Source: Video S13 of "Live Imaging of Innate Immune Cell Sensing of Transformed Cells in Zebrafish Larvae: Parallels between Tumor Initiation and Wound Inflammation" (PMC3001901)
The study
The authors express oncogenes in skin cells of living zebrafish larvae, film how leukocytes behave around these cells, and test whether hydrogen peroxide has a role.

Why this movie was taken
DUOX is an enzyme that makes hydrogen peroxide in larval skin. Embryonic cells carrying heat-shock-inducible V12RASeGFP (oncogenic human HRAS) were transplanted into LysC:DsRed hosts, with DUOX knocked down by morpholino in donor or host. Green: V12RAS+ cells. Red: LysC:DsRed+ leukocytes, largely neutrophils. Three panels: A, control, V12RAS+ cells in a wild-type host, made by injection, not transplantation; B, DUOX morphant V12RAS+ cells in a wild-type host; C, wild-type V12RAS+ cells in a DUOX morphant host. Larvae were selected for imaging at 3 days post-fertilization. Confocal, 1 frame per min according to the methods; a clock is printed at the start. Orange in the closing image is an analysis overlay of cumulative leukocyte footprints. Scale bars probably 50 µm, as in the matching figure.

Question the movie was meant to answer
How do leukocytes move relative to V12RAS+ cells when DUOX is reduced in those cells or in the surrounding host?

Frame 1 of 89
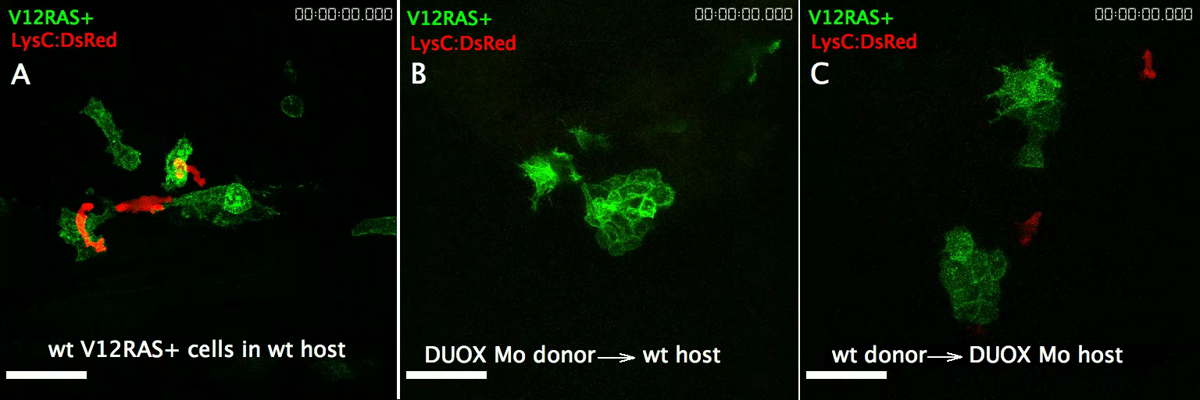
The system is the larval skin, a thin living epithelium patrolled by leukocytes, here carrying cells that express oncogenic HRAS. RAS normally attaches to the plasma membrane, which fits the V12RASeGFP outlining cell borders. At zebrafish wounds, DUOX in the epithelium makes hydrogen peroxide, which helps draw neutrophils in. The experiment asks whether oncogene-expressing cells use a similar signal, and whether the peroxide must come from those cells, their normal neighbours, or both.

In the control, leukocytes are already engaged with V12RAS+ cells. One elongated leukocyte lies along a V12RAS+ cell, another stretches between two of them, and a third overlaps a compact cell with rounded lobes while a tail extends outside it. That overlap could mean close contact or uptake, but also one cell lying above the other.

With DUOX reduced in the donor cells, the V12RAS+ cluster and its spiky neighbour have no visible leukocytes. With DUOX reduced in the host, one leukocyte sits near the lower cluster, a weak LysC:DsRed signal lies at that cluster's edge, and another leukocyte is far off.

This fits weaker recruitment when either source is reduced, but one frame cannot show attraction. The transplanted cells also form larger clusters than the injected control cells, so the panels differ in more than DUOX.

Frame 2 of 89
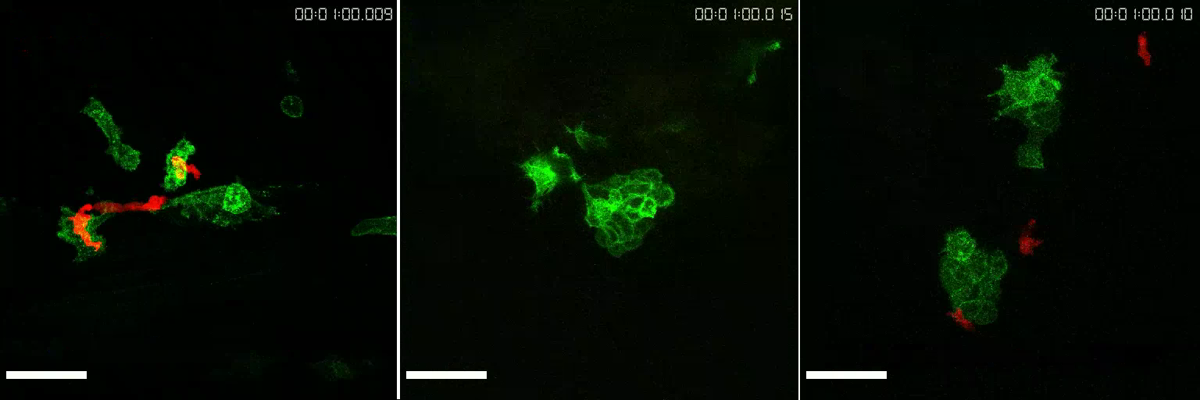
Leukocytes in the control and the DUOX-morphant host are crawling and reshaping within a minute, as amoeboid cells do when actin drives the front and myosin pulls in the rear. In the control, a thin LysC:DsRed link now joins the leukocyte lying between two V12RAS+ cells to the one on the left V12RAS+ cell. Either could have made it: the first may be stretching back, or the second may be sending an arm toward its neighbour. The first still gathers brightly at the elongated V12RAS+ cell's tip, so its direction is not yet clear. The leukocyte overlapping the compact V12RAS+ cell has shortened its tail but stays there.

In the DUOX-morphant host, the weak LysC:DsRed signal is now clearly a leukocyte touching the lower cluster, probably having moved along its edge and into better focus. Its nearby neighbour reshapes without reaching the cluster. Reduced host DUOX therefore has not abolished motility or contact, though this may be a chance encounter or reflect incomplete knockdown. No leukocyte has appeared around the DUOX-morphant donor cells.

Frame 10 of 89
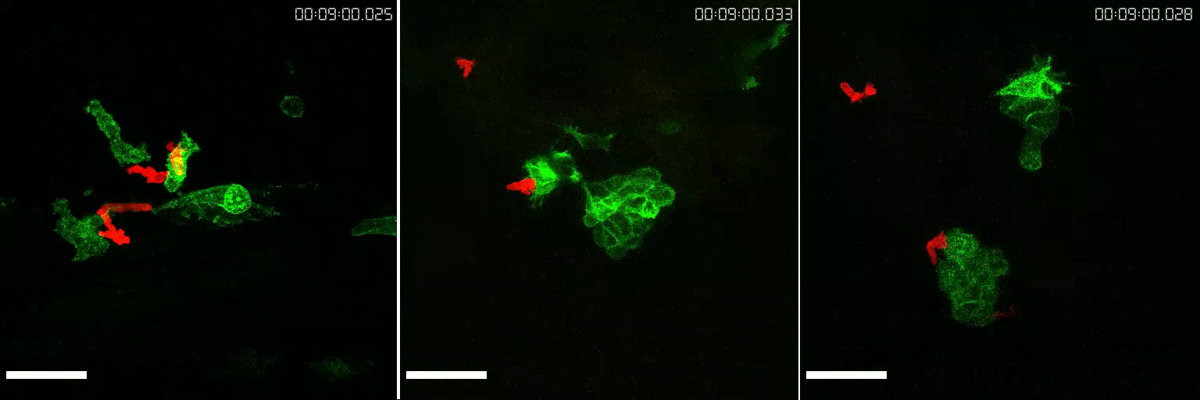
Control leukocytes are making serial, reversible contacts, passing between V12RAS+ cells within minutes. The leukocyte that stretched between two cells moves onto the elongated V12RAS+ cell, lingers, then crosses to the compact one. The compact cell's earlier visitor had by then slipped out toward a neighbouring V12RAS+ cell. That cell leaves no obvious gap in the V12RASeGFP outline and carries none away, so the earlier overlap was probably contact or overlying rather than whole-cell uptake. Their turns could reflect local cues from V12RAS+ cells or simply crowding.

With donor DUOX reduced, a leukocyte appears beside the spiky V12RAS+ cell and touches it within about three minutes, while a second enters farther off. This weakens my first impression of absent recruitment: contact still occurs, perhaps because host cells supply peroxide or by chance. In the DUOX-morphant host, one leukocyte skirts the lower cluster to its opposite end, but its former neighbour drifts away and fades, and the upper cluster remains unvisited.

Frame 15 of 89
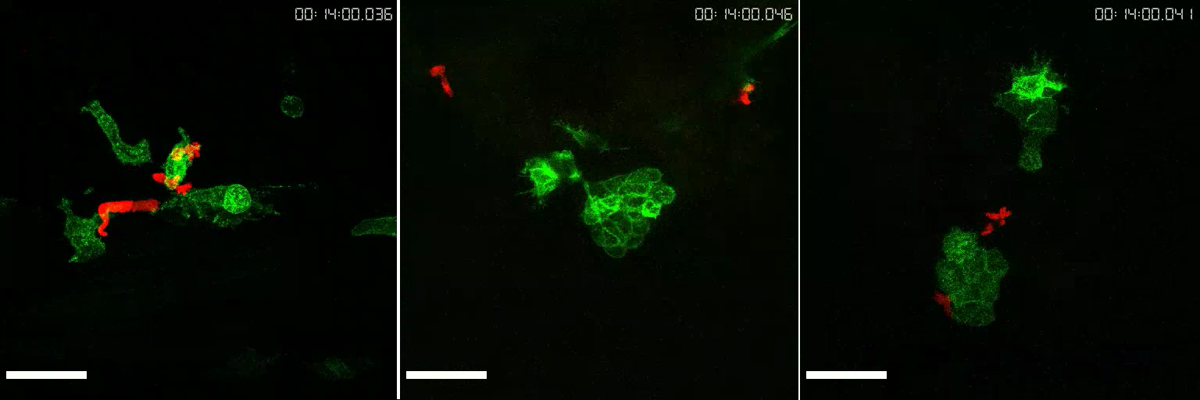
Control leukocytes keep their engagement with V12RAS+ cells, while contacts in the DUOX-reduced panels end after stays of very different length. In the control, the leukocyte beside the compact V12RAS+ cell holds its place for minutes, then pushes across the cell's lower tip and emerges on the far side, while the other visitor shifts to the upper edge without leaving. A third leukocyte reaches out from the left V12RAS+ cell, then draws back against its edge, still in line with a rod-shaped companion that barely moves. That could mean leukocyte-to-leukocyte attraction or a shared tissue path.

With donor DUOX reduced, the leukocyte on the spiky cell shrinks to a fragment and disappears after about four minutes of contact, probably crawling out of the imaged depth, and the large cluster stays unvisited. Another leukocyte enters and touches a distant V12RAS+ process. In the DUOX-morphant host, one leukocyte rounds the lower cluster's top and leaves into the gap, having kept within a few micrometres of that cluster for about 12 minutes, as another appears at its lower edge. Lower host DUOX therefore permits a long stay; lower donor DUOX may shorten contact, but these are few cells.

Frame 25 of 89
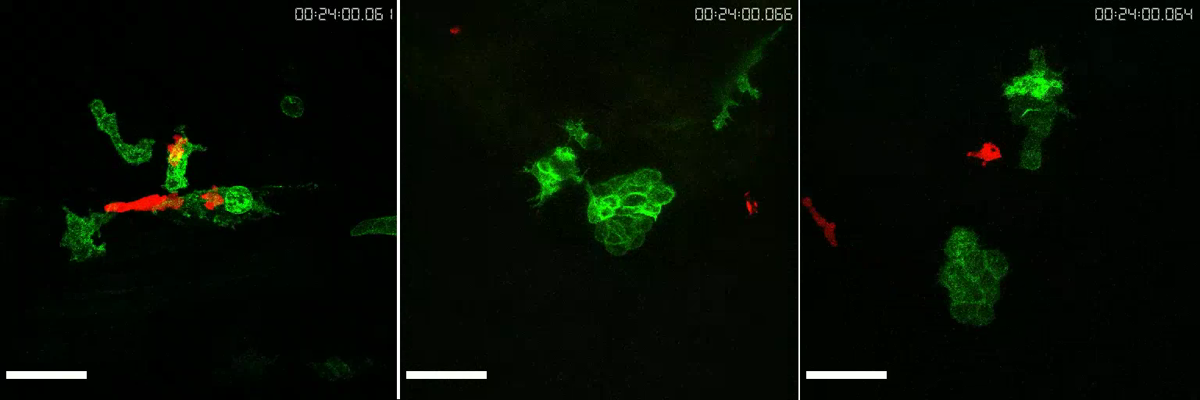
Control leukocytes keep trading one V12RAS+ cell for another, while those in the DUOX-reduced panels leave and wander off. In the control, one leukocyte quits the compact cell's lower tip and crosses within about four minutes to the elongated V12RAS+ cell, settling against its rounded part; another stays on the compact cell throughout. The third keeps probing the left V12RAS+ cell with branched protrusions, and only in the last two minutes draws them in and aligns with its rod-shaped companion toward the elongated cell. Such hand-offs fit local cues from V12RAS+ cells, though leukocytes may also signal to each other.

With donor DUOX reduced, the leukocyte leaves the distant V12RAS+ process after about three minutes of contact and crawls down past the large cluster's flank, dimming, without having reached it. In the DUOX-morphant host, one leaves the lower cluster and keeps going; another fades, then one appears near the still-untouched upper cluster, possibly the same cell. These departures fit weaker retention, but the earlier long stay in the host morphant argues for caution.

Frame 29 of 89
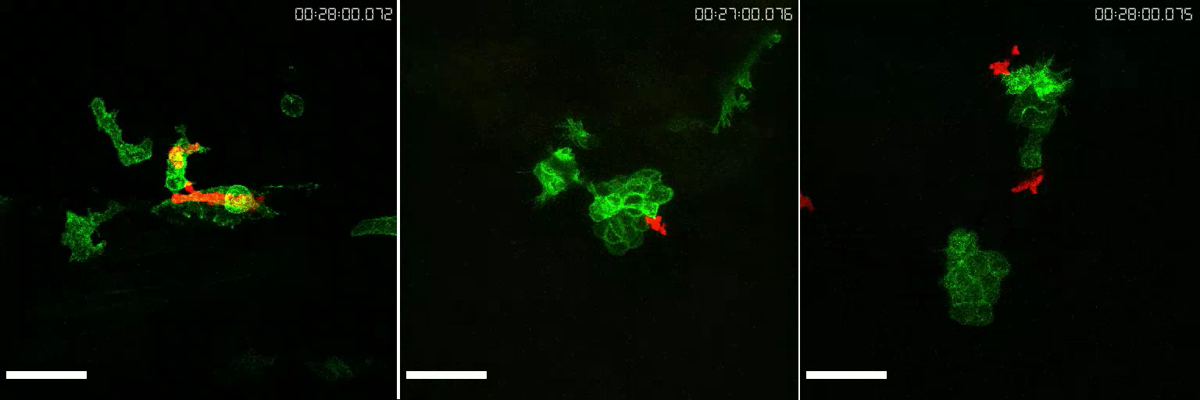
A leukocyte now reaches each of the clusters that had gone unvisited in the DUOX-reduced panels, so lowering DUOX on either side has not abolished encounter. With donor DUOX reduced, the leukocyte beside the large cluster fades, then one, probably the same cell, reappears below it about 30 µm away and runs straight in at roughly 20 µm per minute, touching its edge within two minutes. In the DUOX-morphant host, one leukocyte touches the upper cluster's top, while another crosses the gap just below the lower tip without quite touching it. Residual peroxide, other cues or chance could explain these approaches; whether the visitors stay will test the retention idea.

Control leukocytes concentrate further. The aligned pair slides onto the elongated V12RAS+ cell, abandoning the left one, and a leading front crosses its rounded part. One arm reaches the compact cell's lower tip, meets the leukocyte there, then largely withdraws. That resident shortens and extends along a V12RAS+ process, as if probing it. Leukocyte-to-leukocyte signalling could reinforce this gathering.

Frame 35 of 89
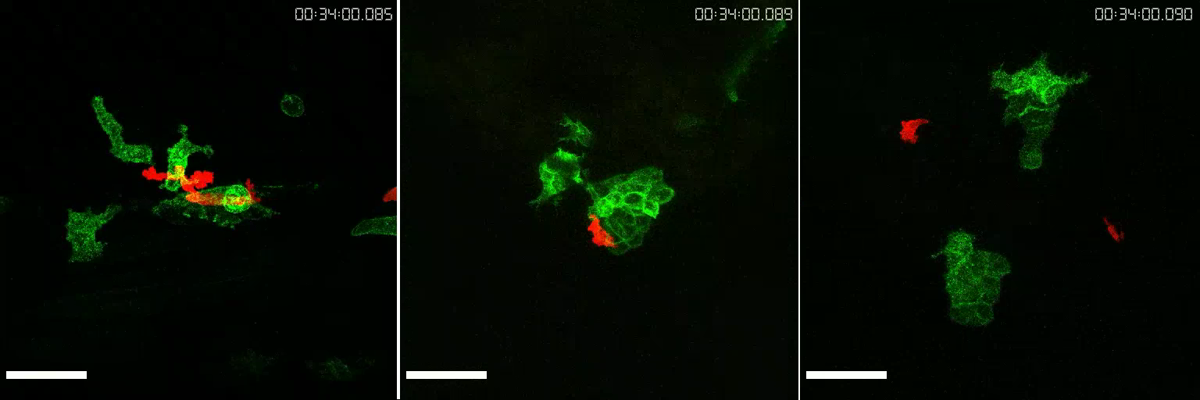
Leukocytes in the DUOX-morphant host move away from the upper cluster almost at once. The one at its top pulls off within about two minutes, trailing a thin tail, while the one that passed just below its lower tip heads the opposite way, skirting wide of the lower cluster. Both cover roughly 10 µm per minute, so they can crawl but are not held, as though a local retention cue were weak.

The leukocyte at the DUOX-morphant donor cluster instead hugs it, crawling around the lower edge to the far side and staying in contact throughout. A second LysC:DsRed piece seen briefly may be another leukocyte or a stretched part of the same one. This weakens my retention idea for donor knockdown; peroxide from host skin could be compensating, though this is one encounter.

Control leukocytes stay packed between the compact and elongated V12RAS+ cells. A bulky one fills the gap, and in the last minute LysC:DsRed signal leaves the compact cell's top and a front emerges low on its opposite side, probably one leukocyte repositioning. Another leukocyte enters beside a distant V12RAS+ cell.

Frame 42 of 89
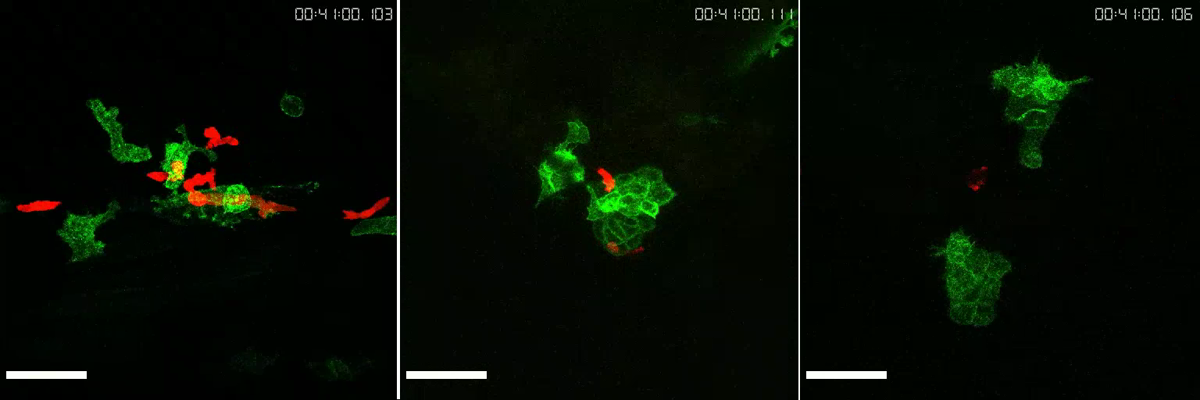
Control leukocytes now arrive from outside as well as trading places. From beside the distant V12RAS+ cell, one crosses at roughly 20 µm per minute, stretched in a nearly straight run, and reaches the elongated V12RAS+ cell. A second trails near the distant cell, and a third enters from the opposite side toward the left V12RAS+ cell. These approaches fit recruitment, but share one line, so a tissue track may guide them. A resident also leaves the elongated cell's rounded part, then branches and turns toward the compact cell's process, so retention is reversible.

With donor DUOX reduced, the extra piece was probably a second leukocyte: one stays at the cluster's lower edge while another moves into the gap by the spiky cell, fades, and likely reappears touching the cluster's top. This again argues against simple loss of retention.

In the DUOX-morphant host, leukocytes make no visible contact. One turns into the gap between clusters and dims, probably leaving focus; others disappear.

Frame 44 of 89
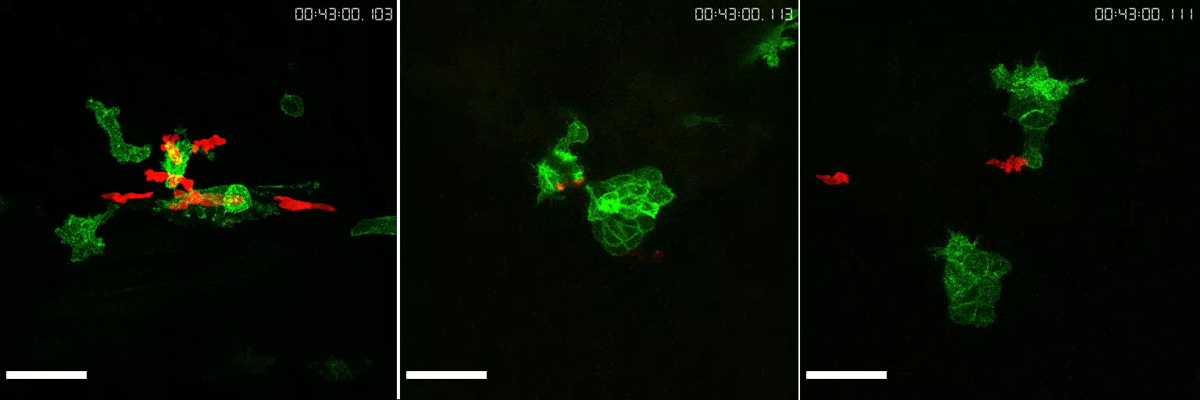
Control leukocytes converge on the elongated V12RAS+ cell from both ends: one sweeps past the left V12RAS+ cell without stopping, the other comes from beside the distant cell, each covering roughly 10 to 35 µm per minute. Opposed approaches favour a cue centred on these cells over one-way drift, though both still share the possible tissue track, and resident leukocytes could be adding signals. On the compact cell, one leukocyte stretches along its length and emerges at its top, while another pushes across the lower tip from the gap and a third extends onto its process.

With donor DUOX reduced, the leukocyte on the large cluster's top crosses to the spiky V12RAS+ cell, leaving two small pieces visible at its edge, while the lower one moves along the large cluster's rim and dims, probably changing depth. This resembles the control hand-offs, with fewer cells.

In the DUOX-morphant host, the dimmed leukocyte brightens, reaches the upper cluster's lower tip and spreads against it, as another enters heading inward. Host knockdown still permits approach; retention remains the test.

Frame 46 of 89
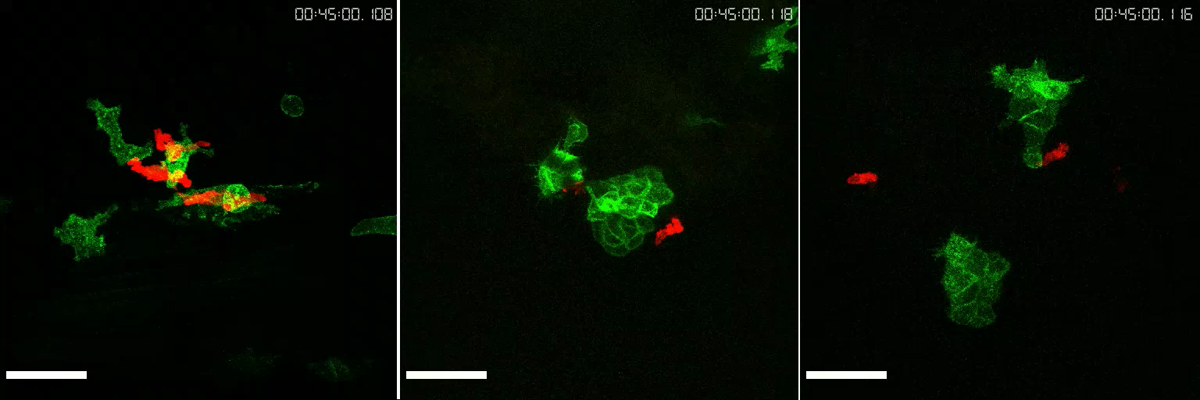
Control leukocytes complete their convergence: the one from beside the distant cell runs onto the elongated V12RAS+ cell's rounded part, its rear advancing about 30 µm in a minute. The opposite arrival reaches the gap below the compact cell, then merges with the crowd, so its final host is unclear. Both stop their runs among V12RAS+ cells, which a through-track alone would not explain, favouring a local stop or attraction cue. LysC:DsRed signal from one or two leukocytes bridges the compact cell's lower tip to a neighbouring V12RAS+ cell, while the leukocyte on the compact cell's process branches, then thins.

With donor DUOX reduced, the lower leukocyte brightens again and crawls up the large cluster's flank, within about 3 µm of its edge. The pieces on the spiky cell gather, then dim, probably changing depth.

In the DUOX-morphant host, the visitor slides beneath the upper cluster's tip to its far side at roughly 14 µm per minute, touching the cluster throughout. Another keeps approaching inward.

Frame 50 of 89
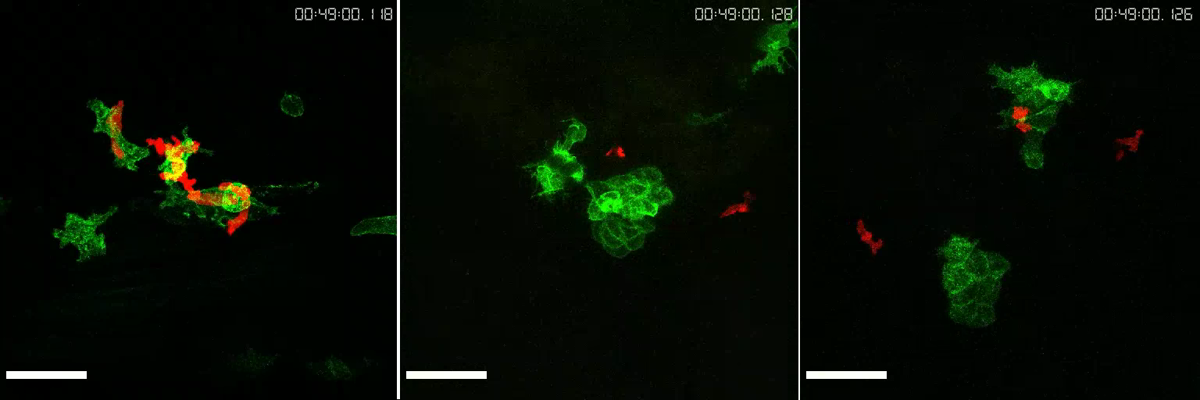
Control leukocytes spread onto another V12RAS+ cell without giving up the ones they hold. From the signal bridging the compact cell's lower tip, one leukocyte separates and crawls up the neighbouring V12RAS+ cell, its front following that cell's body at about 10–15 µm per minute, while another stays behind. Leukocytes also curl around the elongated cell's rounded part. One extends beyond its edge, and signal from the compact cell's tip meets a leukocyte there, so contact between leukocytes may reinforce the gathering.

With donor DUOX reduced, both visitors leave: one stretches away from the large cluster after a long stay, and the small piece moves from the spiky cell into open skin. Retention is possible but reversible here.

In the DUOX-morphant host, the visitor does not leave but crosses the upper cluster's neck onto its body, branching then compacting there, still in contact. The leukocyte that had been heading inward turns away from that cluster, and another brightens nearby without contact.

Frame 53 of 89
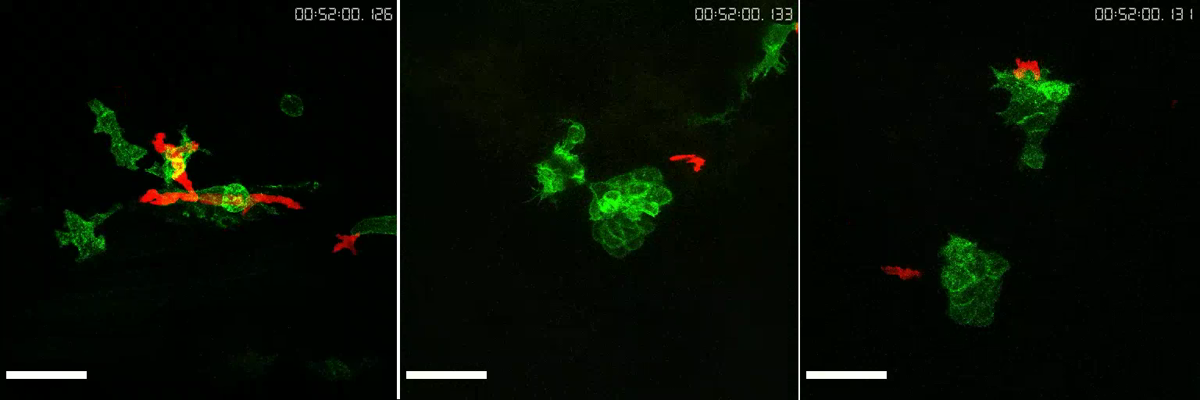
Control leukocytes redistribute along the elongated V12RAS+ cell but stay on it. The arm below its rounded part lengthens for two minutes, then withdraws as a new front runs out alongside the cell's process, gaining roughly 25 µm in the last minute. This looks like competing protrusions, with actin growth consolidating in one front, though overlapping leukocytes could mimic it. Another end extends the opposite way, while the compact cell stays occupied. The leukocyte on the neighbouring V12RAS+ cell crawls off its top and fades, so that visit was brief; a newcomer reaches the distant cell's tip.

With donor DUOX reduced, the small piece emerges as a fuller leukocyte, brushes along the large cluster's top at about 15 µm per minute and passes beyond its edge; the other fades.

In the DUOX-morphant host, the visitor crosses the upper cluster and spreads along its top, a sustained stay that further weakens the simple retention idea. Another leukocyte nears the lower cluster without touching it.

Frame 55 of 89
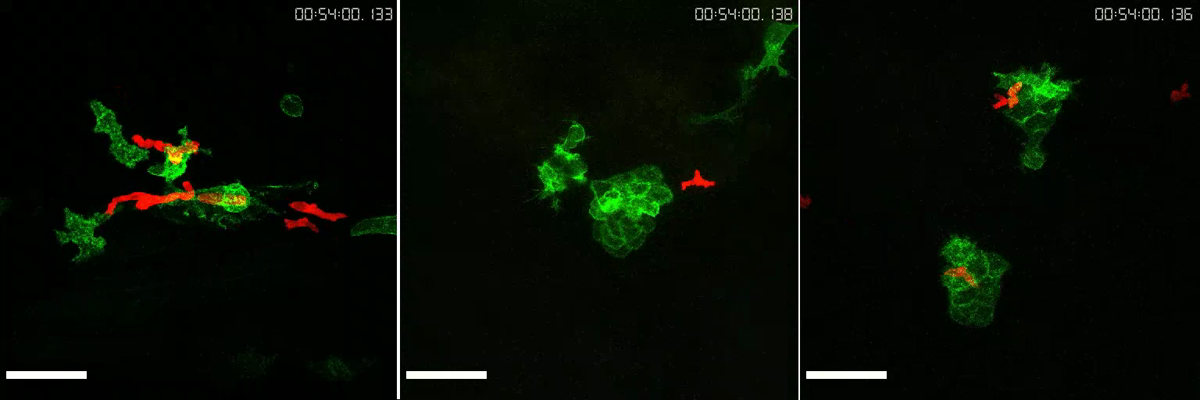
Control leukocytes now spread outward from the crowd. The front beside the elongated V12RAS+ cell's process belongs to a leukocyte that leaves: its rear detaches within a minute, then it slows as the newcomer from the distant cell crawls up alongside. Signal remains over the rounded part, so that cell is still occupied. At the opposite end a leukocyte advances about 12 µm per minute and reaches the left V12RAS+ cell; another extends from the compact cell toward its neighbour, while the link at the compact cell's lower tip withdraws. V12RAS+ cells may offer competing local cues.

With donor DUOX reduced, the leukocyte that had passed the large cluster pivots back and extends an arm toward it, stopping roughly 5 µm short.

In the DUOX-morphant host, a leukocyte runs straight onto the lower cluster at nearly 20 µm per minute and overlaps it fully, while the upper visitor slides from top to side, still in contact. Host knockdown clearly permits approach and sustained contact, though residual peroxide remains possible.

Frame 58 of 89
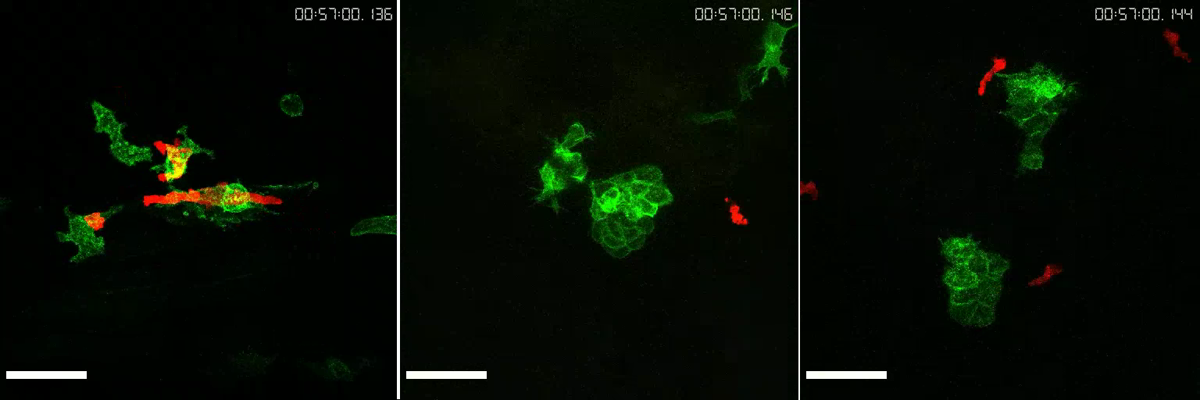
Control leukocytes regather on the elongated V12RAS+ cell: the one I described as leaving it and the newcomer both turn back and reach its rounded part within about two minutes, the larger one's rear advancing up to roughly 20 µm per minute. That departure was a short excursion, which fits a cue still centred on this cell, though leukocyte-to-leukocyte signals could also recall them. At the opposite end, a leukocyte releases its link to the crowd, flattens along the left V12RAS+ cell, then compacts there. The compact cell's visitor withdraws its outward arm while LysC:DsRed signal spreads down to the cell's lower tip.

With donor DUOX reduced, the leukocyte draws in its arm and crawls away from the large cluster.

In the DUOX-morphant host, the leukocyte on the lower cluster crosses and exits the far side within about three minutes, so its full overlap was transit. The upper visitor also detaches but lingers near the cluster's edge. These departures again fit weaker holding, with few cells.

